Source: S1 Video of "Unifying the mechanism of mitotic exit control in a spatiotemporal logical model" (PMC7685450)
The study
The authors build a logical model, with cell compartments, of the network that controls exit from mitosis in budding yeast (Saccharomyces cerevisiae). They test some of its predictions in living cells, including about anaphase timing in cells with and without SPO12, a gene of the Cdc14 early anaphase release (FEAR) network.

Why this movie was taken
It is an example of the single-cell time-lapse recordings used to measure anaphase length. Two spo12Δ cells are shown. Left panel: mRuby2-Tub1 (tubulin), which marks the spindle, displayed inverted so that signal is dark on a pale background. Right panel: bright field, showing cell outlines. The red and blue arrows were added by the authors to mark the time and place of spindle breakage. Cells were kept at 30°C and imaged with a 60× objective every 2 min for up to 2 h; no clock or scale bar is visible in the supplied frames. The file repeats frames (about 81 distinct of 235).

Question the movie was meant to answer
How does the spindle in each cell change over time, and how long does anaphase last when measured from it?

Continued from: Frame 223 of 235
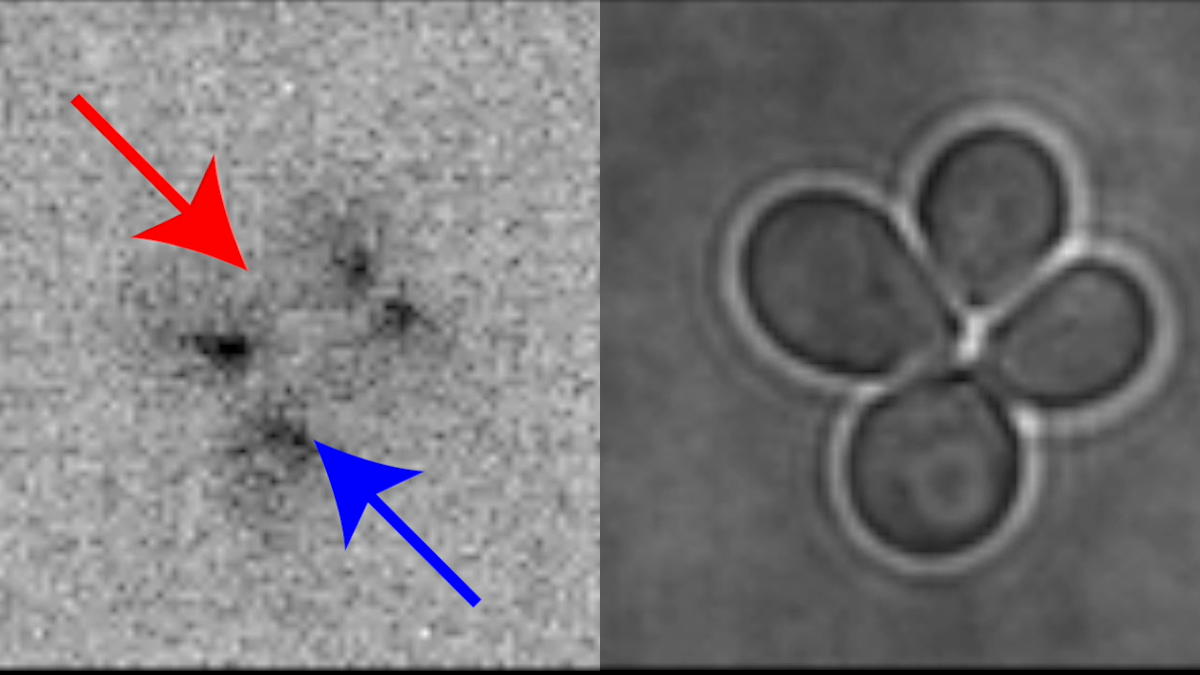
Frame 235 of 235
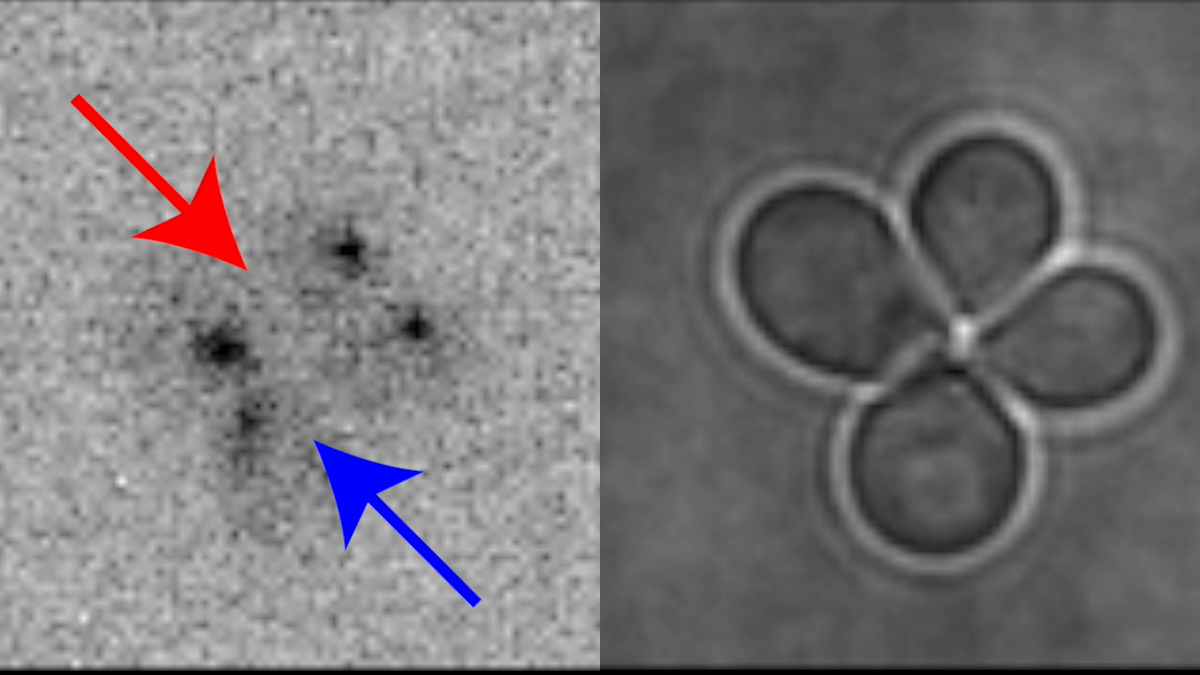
Both cells end the movie past mitotic exit, and in the last 2-min step the lower mother and bud probably separate too. The lower bud jumps outward and a bright boundary appears suddenly along its contact with the mother, where the outlines had been merged. The upper pair changed in the same way some 24 min earlier. Septum cleavage is the likely cause, although no septum marker shows it.

No Tub1 line returns across either neck. The lower mother's hazy array first resolves into thin, angled arms, then collapses to a faint focus farther from the neck, reversing its last move, as expected of a pole wandering on dynamic cytoplasmic microtubules. The lower bud's focus also moves outward, but much of that is the whole bud shifting.

No array lengthens into a new spindle and no clear new bud appears, consistent with G1. The authors' marks still give about 18 min of anaphase above and 30 min below, with less certainty below because of the late trail. Both spo12Δ cells thus completed exit, presumably through the mitotic exit network, but two cells without a SPO12 control cannot show how much the deletion delayed it.

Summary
Budding yeast builds its spindle inside the mother's nucleus, turns it with astral microtubules, and stretches it through the bud neck once cohesin is presumably cleaved. Falling Cdk activity and Cdc14 then allow disassembly, and the cells finally separate. The movie holds 40 images for six frames each; at 2 min per image it spans 78 min.

For the first 12-14 min both cells held short Tub1 bars on the neck side of their mothers, which swivelled, and in the lower cell repeatedly foreshortened, while the buds still grew. The upper cell began anaphase at roughly 12-14 min and the lower at 14-16 min. Each spindle elongated rapidly through its neck, then slowly, bending or fading at the midzone. The upper spindle was marked as broken near 32 min and had a clean gap about 4 min later. The lower was marked near 46 min, although a faint line across its neck lasted until 54 min and was gone at 56. Mother and bud then probably separated, abruptly, at about 54 min above and in the last step, near 78 min, below.

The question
The movie answers this partly. Both spindles go from a short bar (frame 1) to a long, thin line spanning the neck (upper, 49-99; lower, 61-133), then to separate foci (235). Anaphase lasted about 18 min in the upper cell (start 37-43, mark 99, clear gap 109), or up to about 24 min from the earliest start to the gap. It lasted about 30 min in the lower cell (start 43-49, mark 144), or at most about 40 min if the trail at 163 was surviving midzone. These values assume that no acquired images were left out. In other work, SPO12 cells with aligned spindles took 19.2 ± 4.8 min (PMC4887205), so the upper cell is not obviously slow and the lower one is; strains and conditions differ. Two mutant cells cannot show SPO12's effect.

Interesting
1. The lower cell kept its spindle intact about 12 min longer, although anaphase onsets differed by only a few minutes. Its bud began smaller and its spindle wandered more. Without FEAR support, exit may depend more on variable mitotic exit network activation, but in other work spo12Δ lengthened the whole cycle by only about 4 min and a FEAR-blocking net1 mutant exited on time (PMC4474866). The difference is fairly clear; the cause is a guess. Imaging Cdc14 release and Tem1 or Mob1 at the poles in many SPO12 and spo12Δ cells would test it.

2. The lower cell's trail outlasted the marked breakage. It could be persistent midzone or microtubules growing from separated poles. Separation followed the upper mark by about 22 min and the lower mark by about 32 min; it would follow the loss of the lower trail by about 22 min. That hints, weakly, at the later breakage, so I favour neither strongly. Ase1-GFP with a pole marker and z-stacks would separate them.

3. Neither mother visibly rebudded roughly 45 min after the upper breakage and 30 min after the lower. The lower pair had only just separated, so for it this is less surprising. G1 may be long, or the cells stressed by imaging; a bud out of focus is also possible. Confidence is low. Longer recordings with Whi5 and a septin marker, varying light dose, would tell.

